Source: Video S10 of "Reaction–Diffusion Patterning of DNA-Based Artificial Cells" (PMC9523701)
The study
The authors build membraneless artificial cells, roughly spherical condensates 10–40 µm across that self-assemble from cholesterol-bearing DNA four-way junctions. No living cells are involved. Each junction carries a single-stranded "base" strand, a binding site for DNA "patterning" strands of different lengths added to the surrounding solution. They film where these strands are found in the condensates over time.

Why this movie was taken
Condensates were exposed to three patterning strands, in excess over the binding sites, that compete for overlapping parts of the base strand: p1 (16 nt, Alexa 594, red), p6 (30 nt, unlabelled, so dark) and p8 (40 nt, Alexa 488, green). A stop strand, with the same sequence as the base strand, was then added in excess to the solution to sequester unbound patterning strands; the paper gives 16 min for this addition. Confocal sections, zoomed-in view, single panel with red and green overlaid. The printed clock runs from 2 min 13 s to 8 h 56 min 53 s; the frame interval is not stated and may not be constant. Scale bar 20 µm.

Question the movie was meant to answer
How are the red and green signals distributed within the condensates over time, before and after the stop strand is added?

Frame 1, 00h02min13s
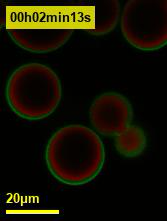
These artificial cells are membraneless condensates of cholesterol-bearing DNA junctions, porous enough for short DNA to diffuse in and dense with base strands that capture it. Patterning therefore pits transport against binding. The short p1 should penetrate fastest, while the longer p6 and p8 move more slowly but pair over more bases, so they can probably evict shorter strands by toehold exchange and free them to bind deeper. With strands in excess, such fronts should keep advancing inward. The stop strand, due at 16 min, tests whether mopping up free strands arrests them.

At 2 min 13 s the condensates are already layered but far from filled. p8 occupies a thin rim at the surface, p1 forms a broader shell just beneath it that fades inward, and the cores of the roughly 20 µm condensates are dark. That order fits p1 running ahead and p8 replacing it from outside. The cores are probably still unoccupied, but unlabelled p6 would also look dark, and no distinct p6 layer can be resolved yet. In the two smaller, touching condensates p1 reaches nearer the centre, as expected for a shorter path, although an off-centre section would look similar. Rims are often stronger on one side, perhaps from uneven strand supply.

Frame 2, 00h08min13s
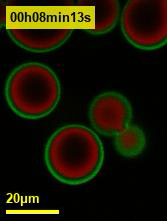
Both fronts are advancing inward, as expected while free strands remain in excess and the stop strand has yet to be added. p8 has thickened and brightened into a continuous shell, while p1 has spread deeper and shrunk the dark cores of the larger condensates. p1's outer edge has also retreated, so p8 is not simply adding to it: the outer zone is losing p1, most likely by toehold exchange, and evicted p1 can rebind at empty sites further in.

A narrow, dim band now separates p8 from p1 in the larger condensates. It is probably base strands held by unlabelled p6, intermediate in length and so in position, though blur between the two signals makes its width uncertain.

Smaller condensates are further along: p1 has nearly filled the middle-sized one, and in the smallest p1 is already confined to a dimmer centre inside a broad p8 zone. With no empty core left there, displaced p1 probably escapes to the solution.

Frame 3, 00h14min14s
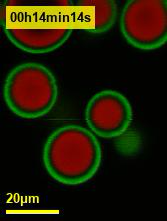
Before the stop strand is due, p1 has finished filling most condensates: the dark cores at 8 min now carry p1 almost to the centre, and only the largest clearly keeps an empty one. This supports the reading that the cores were unoccupied, since p1 should not readily evict the longer p6.

Behind it, exchange continues. The p8 shell is thicker, and p1's outer edge has retreated by roughly another micrometre. The dim band between them has widened and sharpened, now also in the middle-sized condensate. Part of it held p1 earlier and has lost it without gaining p8, so p6 has most likely taken those sites. With cores full, p1 displaced from now on probably has to leave.

The smallest condensate shows only p8, consistent with complete replacement, but it is blurred and may be cut near its edge. The middle-sized one, now sharper and wider, was probably cut off-centre before, so its earlier lead was less certain than I suggested.

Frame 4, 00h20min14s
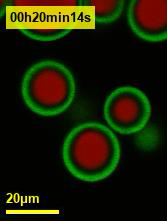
By now the stop strand should have been in solution for about 4 min, but exchange clearly progressed over this interval. In the three fully visible condensates p1's outer edge retreated by a further micrometre or so while the condensates kept their diameters, so p1 was replaced rather than squeezed inward. The p8 shell thickened, and the dim band, probably p6-bound sites, widened as well: p6 appears to displace p1 ahead of p8.

This does not mean the stop strand failed. Some of the advance could have come before 16 min, and patterning strands already inside the condensates may keep exchanging until they bind or leave. Whether the fronts slow needs later frames.

p1 now looks nearly even across the cores, and the visible part of the largest condensate no longer shows its empty centre, so the last free interior sites have probably filled. Neighbouring condensates shifted in groups, perhaps carried by flow when the stop strand was pipetted in.

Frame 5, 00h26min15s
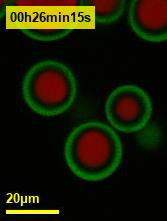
The fronts have slowed sharply, as expected if the stop strand is now capturing the free patterning strands that drove exchange. Over these six minutes p1's outer edge retreats only about 0.3–0.5 µm in the three fully visible condensates, against about 1.3 µm in the previous interval, and the p8 shell keeps nearly the same thickness. Since the condensates keep their size to within about 0.2 µm, the dim band widens only slightly. The small remaining loss of p1 probably reflects p6 already inside finishing its exchange.

Both labels dim without the layers spreading or mixing, p8 by about a third and p1 by only a tenth to a fifth. Such a sudden p8 drop is large for bleaching, which had not stopped p8 brightening before. Some p8 might have left: unbound strands could diffuse out to the stop strand, whereas removing fully paired p8 should be slow because the stop strand has no free toehold to start from. Changed focus or settings could also contribute. Intensity alone cannot separate these; a lasting arrest of the boundaries would be the stronger test.

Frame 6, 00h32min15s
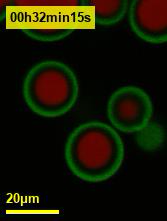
The arrest is holding: about 16 min after the stop strand was due, the fronts have essentially stopped. In the two larger fully visible condensates the p1 core has not shrunk (12–13 µm across), and the p8 shell and the dim, probably p6-bound band keep their widths to within a few tenths of a micrometre. Free strands able to drive exchange are therefore probably scarce, both outside and within.

The right-hand condensate seems to contradict this, its p1 core being smaller and fainter, but its outer diameter fell too, by about 0.7 µm. A section roughly 2 µm off-centre would shrink both by about the observed amounts, so no p1 loss is needed. The smallest condensate, meanwhile, came into better focus and shows p8 throughout, though it may still be cut through its outer p8 zone.

Both labels dim again, but p1 does not spread into the dark band, which favours bleaching or focus over redistribution.

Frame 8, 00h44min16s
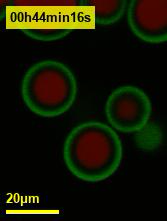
The pattern stays locked in place about 28 min after the stop strand was due. In the two larger fully visible condensates the p8 shell, the dark and probably p6-bound band, and the p1 core keep their widths to within about 0.1 µm across these twelve minutes. The right-hand condensate's outer diameter and p1 core both widened again by about 0.6 µm, which supports an off-centre section, not p1 loss, at 32 min. Twelve minutes before the addition was enough for exchange to rebuild the layering, so free strands able to drive it must now be very scarce.

What changes is p1 brightness. It falls steadily by roughly a quarter throughout the cores, while p8 dims only about 5%, so a shared focus change, which I favoured earlier alongside bleaching, now explains less. Bleaching of p1's dye is the simplest reading. If p1 were being evicted or leaking out to the stop strand, loss should probably start at the core's edge, yet the core dims almost evenly without shrinking. Slow release of p1 throughout the core cannot be excluded, although a 16-nt duplex should dissociate very slowly.

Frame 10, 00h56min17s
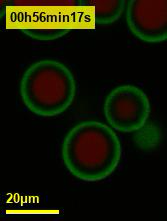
The condensates have not visibly changed their pattern, about 40 min after the stop strand was due. The p8 shell, the dark, probably p6-bound band and the p1 core keep their order and, to within about half a micrometre, their widths in all three fully visible condensates. Exchange remains arrested although p1 is the weakest binder and still sits beside sites held by longer strands. That fits bound p6 and p8 being held firmly on their own base strands, with too few free copies left to invade p1's sites.

The p1 core dims again, fairly evenly, while p8 fades less. Any apparent shrinkage of the core is slight and could simply reflect its fainter edge. Bleaching therefore remains the simplest explanation, with slow p1 loss still possible. The outer diameters hold steady too, so the right-hand condensate's small core is not a sign of continuing exchange there.

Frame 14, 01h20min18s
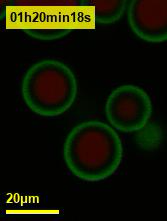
The condensates still hold the same layered pattern more than an hour after the stop strand was due. In the three fully visible ones the outer diameters, p8 shell, dark and probably p6-bound band, and p1 core keep their widths to within about half a micrometre, and they merely shift together slightly.

Such stability needs more than a lack of free strands. If the base-bearing DNA junctions themselves wandered through the condensate, they would carry bound p1 and p8 across the boundaries and blur them. No such blurring shows over these 24 minutes, so the cholesterol-linked network probably behaves almost as a fixed scaffold at this scale, while unbound strands could move through it.

Both labels fade modestly, p1 again without retreating at its edge. Bleaching remains the simplest reading, though brightness alone cannot exclude slow strand loss.

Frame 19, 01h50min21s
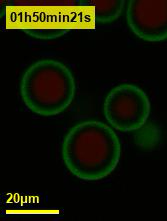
The condensates remain arrested, now more than 90 min after the stop strand was due. In the three fully visible ones, the outer diameters, p8 shell, dark and probably p6-bound band, and p1 core match those of half an hour ago to within about 0.2 µm; they only drift together. Before the addition, six minutes was enough to move the fronts by about a micrometre, so exchange and mixing of the base-bearing junctions must both be negligible over this half hour.

p1 dims by about 15% throughout the cores, and p8 by about 6%. The p1 fade is slower than the roughly one-quarter lost between 32 and 44 min. Bleaching at a constant rate per exposure would not slow like that, so part of the earlier loss may have been something else, such as weakly held p1 escaping or a focus change. At these low signals the comparison is rough, and bleaching remains the simplest reading for the present fade.

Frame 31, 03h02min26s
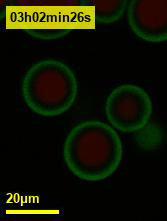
The condensates remain arrested nearly three hours after the stop strand was due. Across these 72 minutes the p8 shell, the dark and probably p6-bound band, and the p1 core keep their widths to within a few tenths of a micrometre in all three fully visible condensates, which only drift together.

This tightens the limit on mixing. If the base-bearing junctions had diffused, boundaries that look unchanged to about half a micrometre imply a coefficient of roughly 3 × 10⁻⁵ µm²/s or less. Short DNA free in water moves around a million times faster, so the scaffold is effectively immobile.

p1 fades by only about 5%. With steady imaging, bleaching should not have removed a quarter of the signal in 12 minutes earlier and so little since. I therefore favoured bleaching too strongly for that early loss; escape of weakly held p1, or changed focus or settings, remain possible.

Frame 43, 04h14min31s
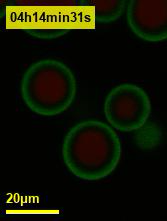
The condensates remain arrested about four hours after the stop strand was due. In all three fully visible ones the p8 shell, the dark and probably p6-bound band, and the p1 core change width by no more than about half a micrometre over these 72 minutes, about the uncertainty in placing such faint, soft edges, while the condensates drift slightly together.

p1 brightness in the cores is now almost level, with at most a slight fade in p8. The remaining p1 therefore seems stably paired, because any p1 that let go would have to cross outer layers whose sites are largely taken and would then probably be captured by the stop strand. The stop strand itself has no free toehold on fully paired p1. Bound p1 still leaves part of each base strand open to p6 or p8, so its unmoved edge again implies that free invaders are nearly absent.

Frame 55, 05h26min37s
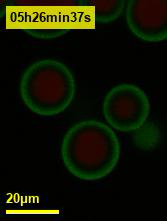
The condensates hold nearly the same arrested pattern for another 72 minutes, more than five hours after the stop strand was due. In the two larger fully visible ones the p1 core is still 12–12.5 µm across, close to its size at 32 min. Over nearly five hours, an edge steady to about half a micrometre would put junction mixing at roughly 10⁻⁵ µm²/s or less, a rough figure given such faint boundaries.

The arrest may not be quite complete for p8. The surface has not moved, but p8's inner edge now lies about 0.2–0.3 µm deeper than at 32 min, too small to see in any one interval. A trickle of p8 still exchanging into the dark, probably p6-bound band would do this, as might a little junction mixing.

The lower and right-hand condensates have also stayed separate and round despite lying almost against each other. That fits a solid-like scaffold, though it is weak evidence because they may not truly touch.

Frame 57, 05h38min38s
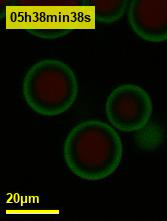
The condensates did not visibly change their pattern over these twelve minutes. In the three fully visible ones the p8 shell, the dark and probably p6-bound band, and the p1 core keep their widths and brightness to within measurement error, so strand exchange remains arrested more than five hours after the stop strand was due.

All the condensates shift together by about 1 µm while their spacing stays fixed to about 0.1 µm. That looks like sample or stage drift, not motion of their own. Free 20 µm spheres, even slowed by a nearby surface, should wander apart by a few micrometres in this time, so these are probably stuck to the chamber floor. That further weakens my last note's argument from the lower and right-hand condensates staying separate: pinned neighbours could fail to fuse simply because they never meet. The unblurred layers remain the better evidence for a nearly fixed scaffold.

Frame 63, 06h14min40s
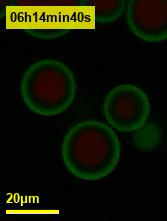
The condensates did not visibly change their pattern over these 36 minutes. In the three fully visible ones, the p8 shell, the dark and probably p6-bound band, and the p1 core keep their widths and brightness to within frame-to-frame fluctuation, so exchange remains arrested about six hours after the stop strand was due. All move together by under 1 µm with their spacing unchanged, which again fits condensates stuck to a drifting floor.

The frozen pattern also preserves how far exchange got. From surface to p1 edge, all three have lost p1 over a similar depth, roughly 4.4–5.2 µm, although their diameters run from about 18 to 22 µm. That is what fronts starting together at every surface and halted together would leave, so the smaller condensate has a smaller p1 core mainly because it had less interior to begin with. Sectioning height and the faint p1 edge make this comparison approximate.

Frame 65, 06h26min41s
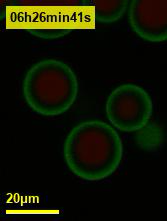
The condensates did not visibly change their pattern over these twelve minutes. In all three fully visible ones the p8 shell, the dark and probably p6-bound band, and the p1 core hold their widths and brightness to within normal fluctuation, so exchange stays arrested more than six hours after the stop strand was due. All shift together by just under 1 µm with fixed spacing, again fitting condensates stuck to a drifting floor.

If they do rest on one floor, the smallest condensate reads differently. A section through the middles of the 20 µm condensates would lie about 10 µm up, near the top of a small neighbour. There, a condensate about 13 µm across would give roughly this 11 µm soft-edged disc, cut within 3 µm of its top and so mostly inside p8's outer zone. Its all-p8 appearance is therefore weak evidence for the complete replacement I suggested at 14 min.

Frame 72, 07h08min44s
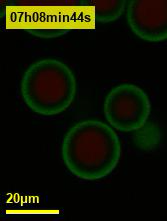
The condensates did not visibly change their pattern over these 42 minutes, nearly seven hours after the stop strand was due. In the three fully visible ones the p8 shell, the dark, probably p6-bound band and the p1 core hold their widths and brightness to within frame-to-frame flutter, so strand exchange remains nearly arrested. All shift together by about 0.8 µm with fixed spacing, in small steps that sometimes reverse, which looks more like imprecise stage repositioning than the steady floor drift I suggested.

The arrest has also preserved the soft inner side of the p8 shell. p8 is strongest near the surface and fades inward over a micrometre or two, so sites there are probably shared between p8 and p6, as would happen if p8 diffused a little way in before completing each exchange. Optical blur adds to this softness. That soft side has crept inward by only about 0.2–0.3 µm in the larger condensates since 32 min, which again points to tightly paired strands on a nearly fixed scaffold.

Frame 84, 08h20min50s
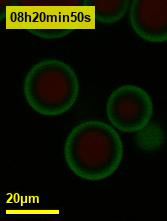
The condensates did not visibly change their pattern over these 72 minutes, about eight hours after the stop strand was due. In all three fully visible ones the p8 shell, the dark and probably p6-bound band, and the p1 core keep their widths and brightness to within frame-to-frame flutter. All move together by about 1 µm with fixed spacing, going back and forth on the way, which again fits imprecise stage repositioning.

Such persistence is best read as a kinetic trap, not equilibrium. With free strands in excess, the longest strand, p8, should eventually win everywhere, and it does within about an hour and a half in the paper's companion recording without stop strand. With stop strand in excess, bound strands should eventually be shared with it, since it has the same sequence as the base strand. Neither comes close here, probably because both routes are blocked: free invaders are nearly absent, and the stop strand has no toehold on fully paired strands. The trap may leak very slowly, since p8's inner edge in the larger condensates has crept inward about 0.3–0.4 µm since 32 min.

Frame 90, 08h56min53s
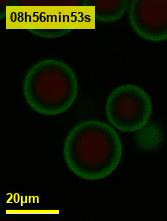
The condensates did not visibly change their pattern over these last 36 minutes, so the layers nearly frozen soon after the stop strand was due last to the end, nearly nine hours in. In all three fully visible ones, the p8 shell, the dark and probably p6-bound band, and the p1 core keep their widths and brightness to within frame-to-frame flutter, and they shift together by only about 0.4 µm.

A front fed by diffusion can slow by itself, but that would not explain this. In the two larger condensates p1's edge retreated about 0.8, 1.2 and then 1.3 µm in the three six-minute intervals up to 20 min, so it was not slowing, and then only about 0.4 µm by 26 min. Running out of strands is unlikely too, since they were in excess. In the paper's companion recording without stop strand, p1 left a condensate about 26 µm across within 17 min and p8 filled it by about 40 min. Capture by the stop strand is therefore the best explanation, although the two recordings may differ in strand supply, and p6 is inferred only from darkness.

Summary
These condensates turn strand length into position. Short p1 diffuses in fastest, while the longer p6 and p8 follow and probably evict shorter strands by toehold exchange, so layers form and travel inward. At 2 min p8 marked a thin rim over a p1 shell around an empty core. By 8 min both fronts had advanced and a dim band, probably p6-bound sites, was appearing between them. By 14 min p1 had filled most cores, and by 20 min its outer edge had retreated further as p8 and the dim band thickened. After the stop strand (16 min by the paper), p1's edge moved only about 0.3–0.5 µm between 20 and 26 min, against about 1.3 µm in the six minutes before, and all fronts had essentially stopped by 32 min. The layers then kept their order, and their widths to within about half a micrometre, until 8 h 57 min, though p8's inner edge crept inward by about 0.3–0.4 µm in the larger condensates. This looks like a slightly leaky kinetic trap: free invaders are scarce, and the stop strand probably lacks a toehold on fully paired strands.

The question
Before the stop strand, p1 (red) moved from a subsurface shell at 2 min into the cores by 14 min, while p8 (green) thickened inward from the surface and p1's outer edge retreated. Afterwards, the order stayed fixed from 32 min to 8 h 57 min: p8 outside, a dark band, p1 inside. The movie answers the distribution question clearly for the three fully visible condensates. It has no control of its own, but in the paper's companion recording of the same three strands without stop strand, p1 was gone from a 26 µm condensate by 17 min and p8 filled it by about 40 min. That supports capture by the stop strand as the cause of the arrest, although strand supply may differ between the recordings. The band's p6 identity is inferred from darkness, and the smallest condensate, probably cut off-centre, is uninformative about full replacement.

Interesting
1. The condensate scaffold seems almost immobile. p1's edge stayed put to within about 0.2 µm for over eight hours, and p8's moved by only about 0.3–0.4 µm, so base-bearing junctions probably mix at 10⁻⁵ µm²/s or less. Whether the p8 creep is mixing or residual exchange is open. I am fairly confident of the limit, though blur and faint p1 edges restrict precision. Bleaching a spot on dye-labelled junctions and watching for recovery would test it.

2. After the stop strand the labels dimmed without moving. p8 lost about a third of its brightness between 20 and 26 min, and p1 lost about two-thirds by 3 h, a quarter of it going between 32 and 44 min, then nearly levelled off. In the wider view of this sample, large and small condensates lost the same fraction of p1, which argues against leakage limited by distance to the surface. The slowing argues against simple bleaching, and p8 barely faded over dozens of exposures in the recording without stop strand. Release of strands throughout, bleaching or changed settings remain possible; confidence is low. Swapping dyes, varying exposure, and measuring p1 in solution would separate these.

3. p1 was lost to a similar depth, roughly 4.4–5.2 µm, in condensates 18–22 µm across. In the wider view, depth did not depend on size across about 35 condensates but changed from one side of the field to the other. Exchange depth may therefore depend mainly on time before arrest and local strand supply, so size sets the leftover core. Confidence is moderate, from single sections. Z-stacks across many sizes, with several stop times and well-mixed strands, would test it.

